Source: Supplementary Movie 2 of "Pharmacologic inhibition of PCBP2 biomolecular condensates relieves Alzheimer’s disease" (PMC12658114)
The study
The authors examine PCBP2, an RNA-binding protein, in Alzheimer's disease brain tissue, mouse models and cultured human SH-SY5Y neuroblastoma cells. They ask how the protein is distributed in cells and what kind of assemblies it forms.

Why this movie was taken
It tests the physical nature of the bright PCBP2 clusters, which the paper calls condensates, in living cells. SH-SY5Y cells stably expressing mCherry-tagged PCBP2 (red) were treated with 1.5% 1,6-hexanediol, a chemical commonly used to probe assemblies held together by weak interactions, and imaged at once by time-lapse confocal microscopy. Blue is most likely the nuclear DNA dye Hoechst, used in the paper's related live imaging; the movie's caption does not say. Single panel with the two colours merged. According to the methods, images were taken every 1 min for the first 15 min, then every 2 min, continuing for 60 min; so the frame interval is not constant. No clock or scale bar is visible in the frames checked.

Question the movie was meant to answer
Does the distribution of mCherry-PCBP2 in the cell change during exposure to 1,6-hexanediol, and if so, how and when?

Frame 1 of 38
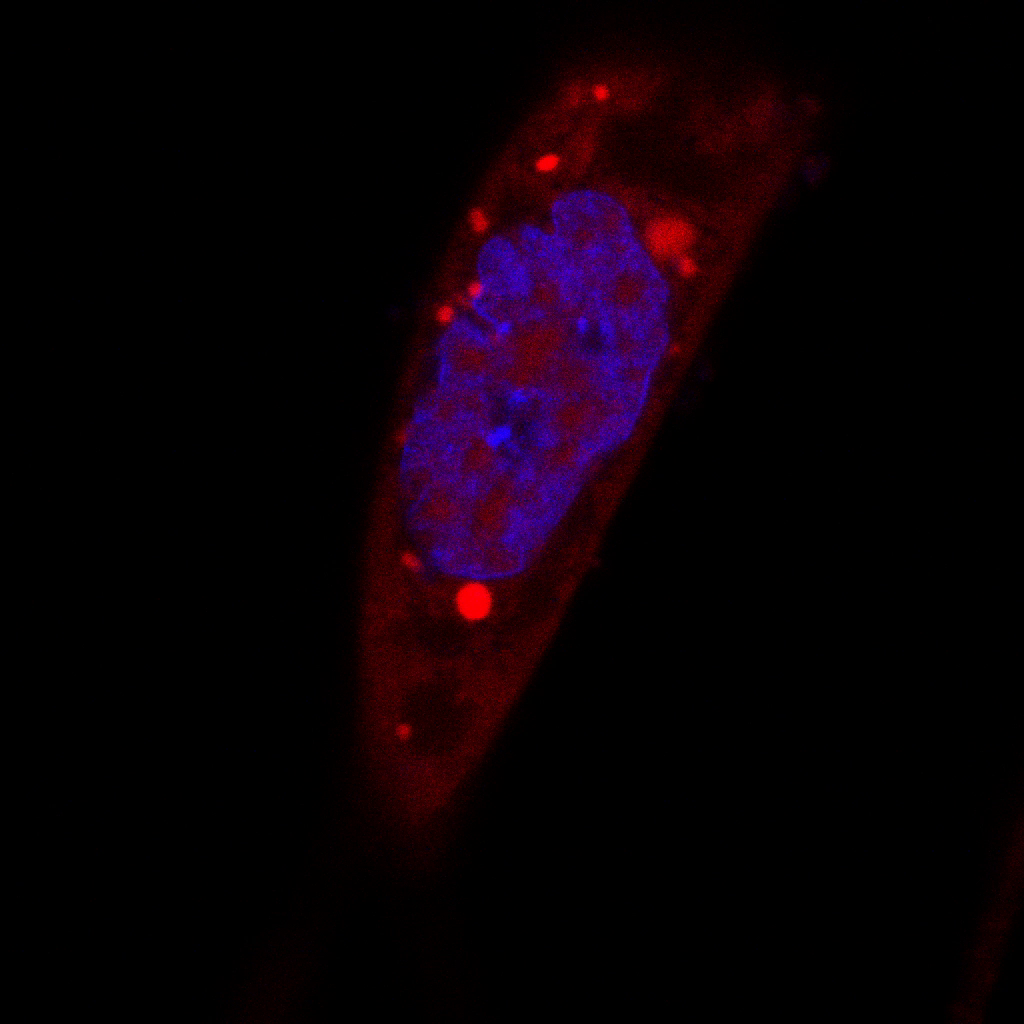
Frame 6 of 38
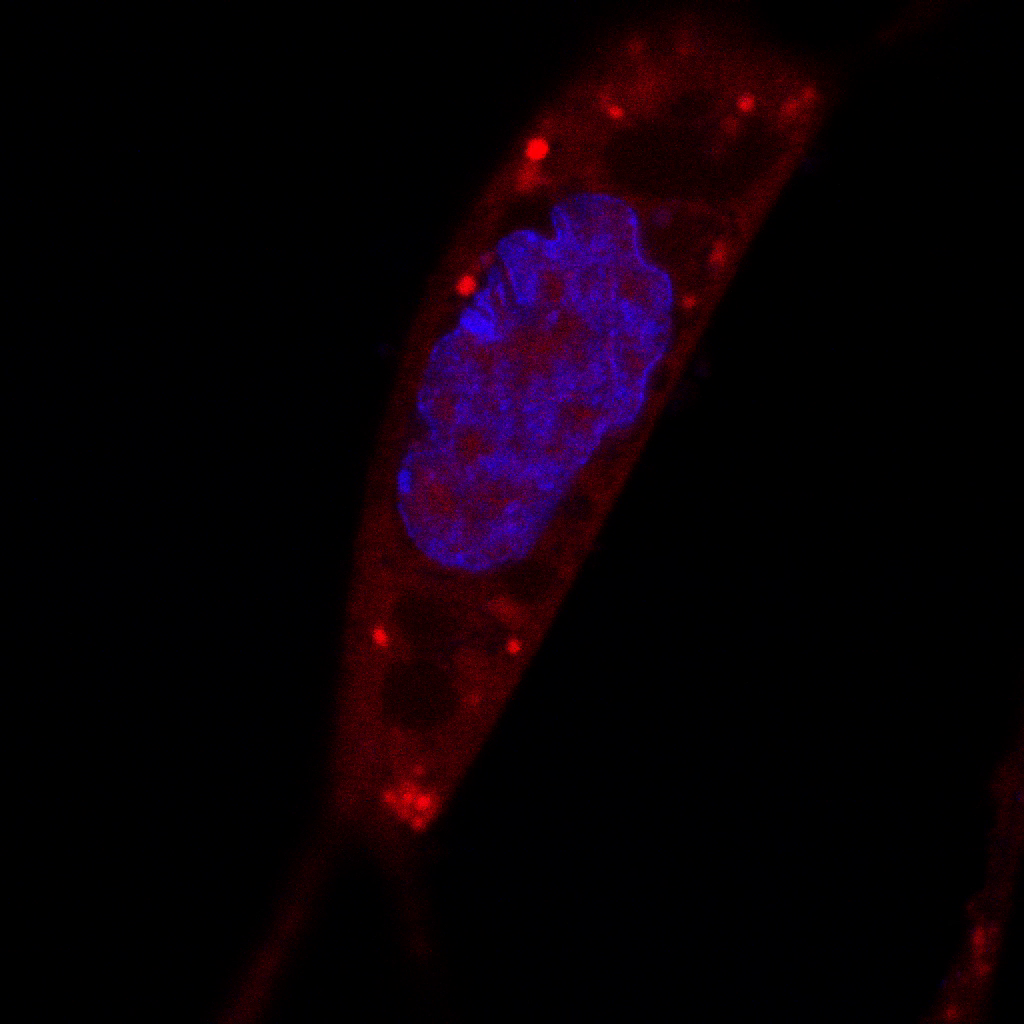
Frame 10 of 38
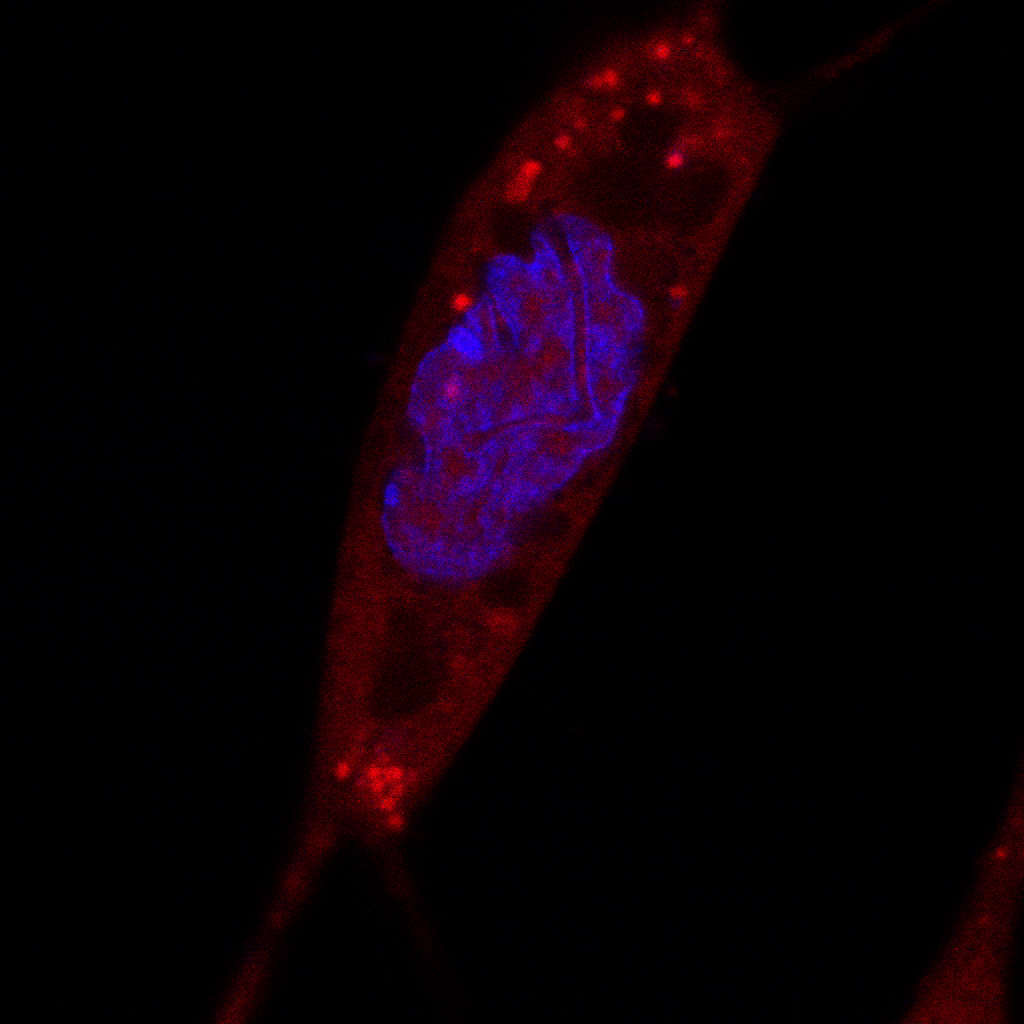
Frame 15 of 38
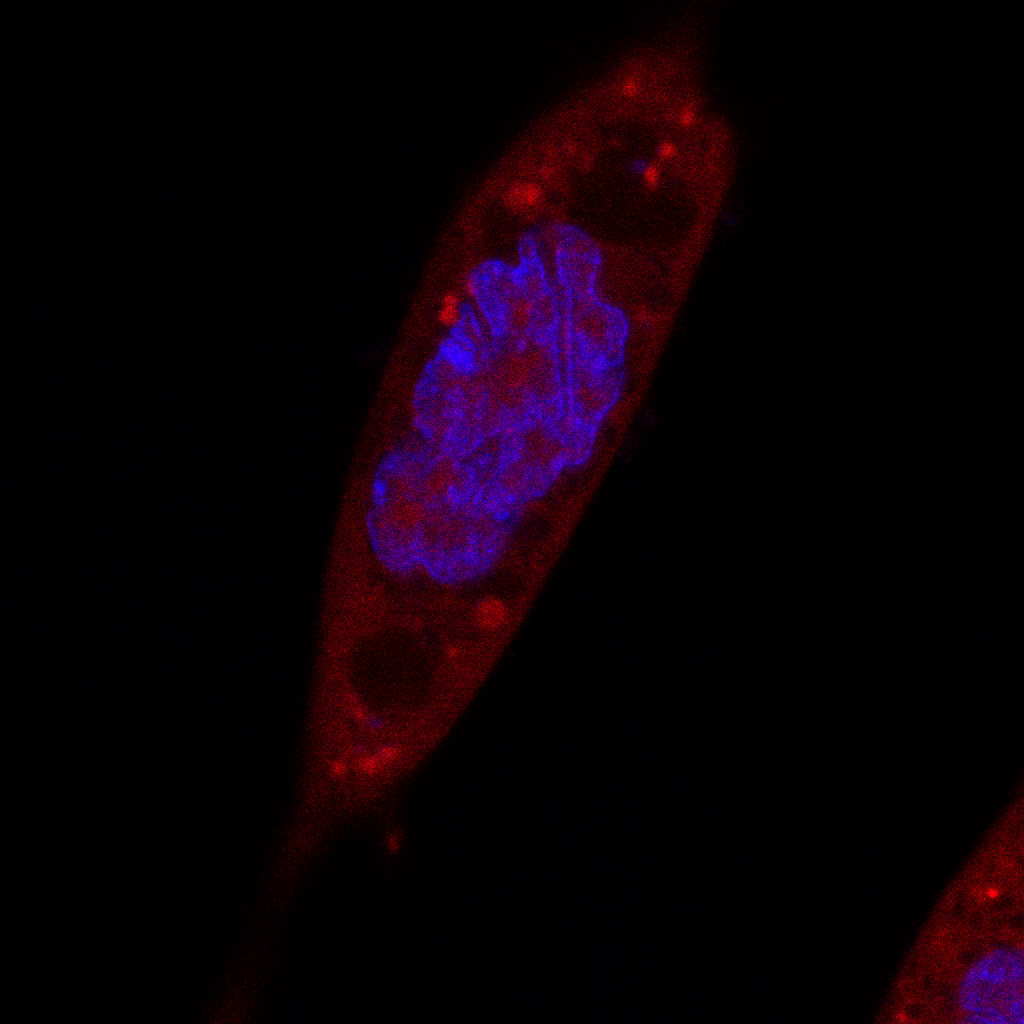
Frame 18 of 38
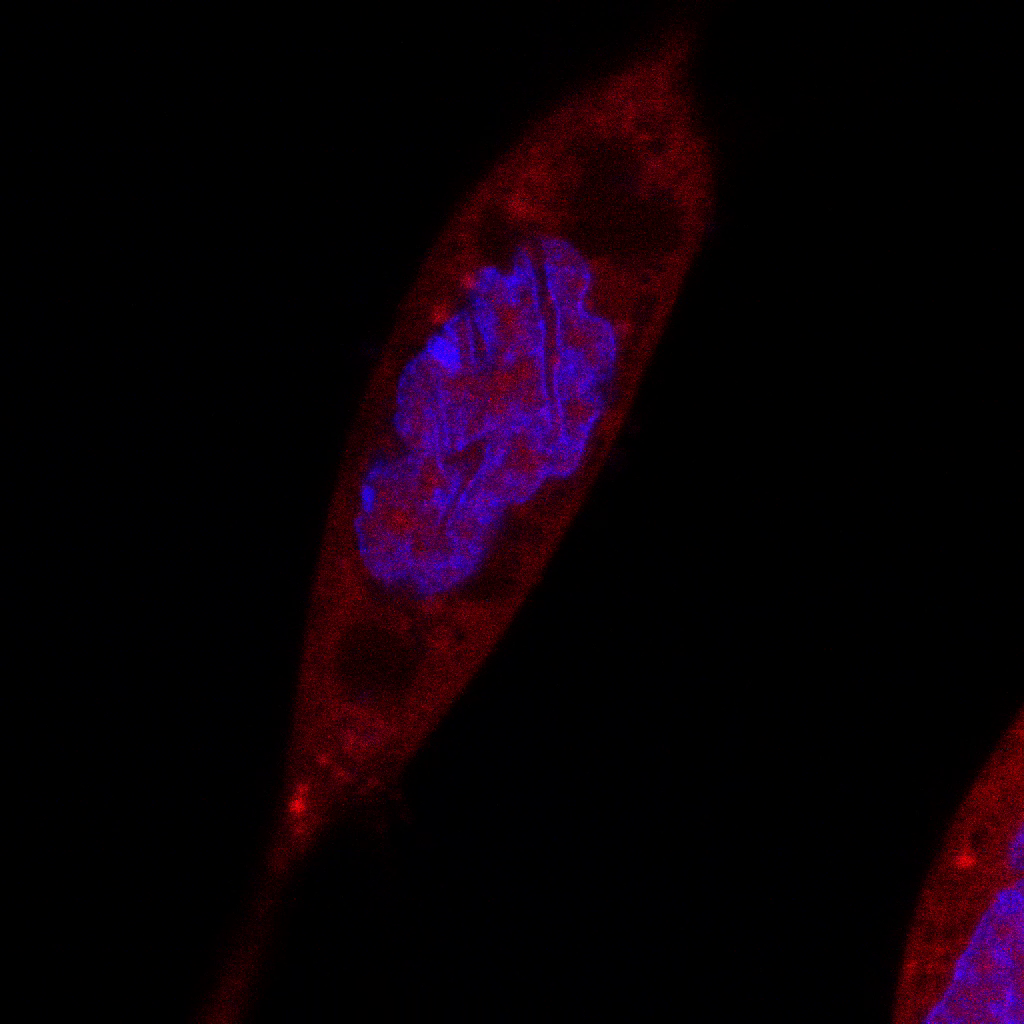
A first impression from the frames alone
Many small puncta gather at both cell ends as the two largest clusters leave view. Seen: few puncta lie at the extreme ends in frame 1. From frames 3-4 onward, puncta multiply at the blunt end and a tight group builds at the process base, while the large clusters disappear at frames 4 and 6. Inference: hexanediol could break large assemblies into small, mobile, resistant pieces that transport carries to the ends; or new stress-induced granules could form; or focal drift toward the substrate could expose thin peripheral regions. Fragmentation is an alternative to dissolution that the background does not mention. No splitting event is visible.

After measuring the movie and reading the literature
Focus shift probably reveals hidden PCBP2 spots
In one filmed cell, small bright PCBP2 spots seem to gather at both ends after hexanediol, but the focal plane shifts at the same time, so many were probably already there at a different height.

What cannot be tested comes first: this is one cell in one plane, with no z-stack, marker or photoconversion. Height, and whether the puncta existed beforehand, are inferred.

In the first minutes after hexanediol, the imaged plane does show more small PCBP2 puncta at the cell's two ends. Counts at tip and blunt end rise from 7+5 in frame 1 to 21+14 in frame 11, and excess red at the tip from 8 to a peak of 161 at frame 7. The two large clusters disappear at frames 4 and 6. No punctum is seen travelling to an end and no cluster splitting.

The order of events argues against fragmentation of the upper cluster. It is no smaller at frame 5 than at frame 1 (2958 versus 2379 px) and absent one frame later, yet end counts are already rising. The lower cluster leaves at frame 4 with a dim body near its last position; a contribution from it is not excluded.

The section is changing at the same time. In frames 1-2 the processes are blurred and the adjacent cell barely visible; by frame 4 their brightness is 2.5- to 4-fold higher. DNA texture similarity to frame 1 drops to 0.45 by frame 5, while the nuclear outline keeps its area within 1%, which points to a different optical section rather than shrinkage. At frame 12 the processes blur again and end puncta drop together, 21 to 3 and 14 to 6, then partly return. This single reversal is the strongest evidence.

The statistics are weaker. Tip signal changes more when nuclear sections differ (rho -0.61, p=0.036), but significance is lost without the frame 11-12 pair (p=0.089), over frames 1-18 (p=0.13), and when puncta are counted (both ends p=0.28). Process brightness is an inconsistent frame-to-frame gauge. After frame 12 the processes brighten again without tip counts following (rho 0.09), so later fading is probably real. I put the focus account at about 70% for the early rise. Whether the stage drifted or the cell rose is unknown.

Hexanediol can induce stress granules (PMC5014549), so new puncta may contribute. The untreated movie shows no build-up but lacks the drug.

The paper passages read do not report the rise or discuss focus; Fig. 1h shows this cell at four times only, and Supplementary Figs 1-2 contain no hexanediol. The practical lesson is narrow: in this movie, the timing of large-cluster loss should not be read as dissolution without z-stacks.

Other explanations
A. Fragmentation of large clusters then transport (about 6%). For: large clusters vanish as small ones appear; the lower cluster (gone at f4, dim remnant) could in principle feed some later tip puncta. Against (seen): 0 splitting events; the upper cluster, 1 of 2, is not smaller through f5 while end counts already rise. Untested: photoconversion.
B. New stress-granule-like puncta induced by hexanediol (about 14%). For: hexanediol induces G3BP1/PABP1 granules in HeLa cells at 3.5% (PMC5014549); timing of minutes fits. Against: most end puncta vanish in one frame at f12 with the blurring of processes; non-end counts do not rise over f1-7 (12, 2, 7, 9, 8, 5, 2). Untested: no marker.
C. Real redistribution of existing puncta toward the ends (about 9%). For: spots change position between frames. Against: end and non-end counts are not inversely related over f1-12 (rho 0.18, p=0.58), so no trade-off between regions is shown; the f12 loss is abrupt.
D. Noise, splice or display rescaling (<1%): median red 48-56 over f1-11, no duplicate frames (smallest frame difference 1.57).

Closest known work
Nearest: PMC5014549 (Wheeler 2016, passages opened): hexanediol induces stress granules in yeast and HeLa and alters cell shape. Same: cytoplasmic puncta after hexanediol. Differs: 3.5% in HeLa, marker-confirmed, no cell-end pattern, not PCBP2. Left as new: only the apparent cell-end pattern of PCBP2, which focus probably explains, so nothing established.
PMC8369800 (passages opened): 1.5% hexanediol reduces nuclear puncta at 2-5 min, reaggregation at 10-30 min; same dose, but nuclear, fixed mouse ES cells. PMC4522596 (opened): hexanediol dissolves non-amyloid assemblies. PMC9758202 (opened): hexanediol does not diagnose phase separation. PMC7898662 (not opened, abstract): chromatin condensation. PMC5943362 (not opened, abstract): maintaining focus in time-lapse is a known problem. My searches found no report of PCBP2 puncta gathering at cell ends under hexanediol.

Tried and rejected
Upper-cluster tracks started at the wrong row were discarded; a check is the corrected track. Region masses in a check were not used as a mass budget because the upper cluster switches regions. Process brightness as a frame-to-frame focus gauge gave mixed results and fails over f12-25. The nuclear-similarity correlation, first taken as firm, is not robust to leaving out single pairs or to using counts. An earlier idea that non-end counts fall as end counts rise was dropped (rho 0.18). A bright spot near the lower nuclear edge at f17 only (802 px) might be the lower cluster returning; identity cannot be established.

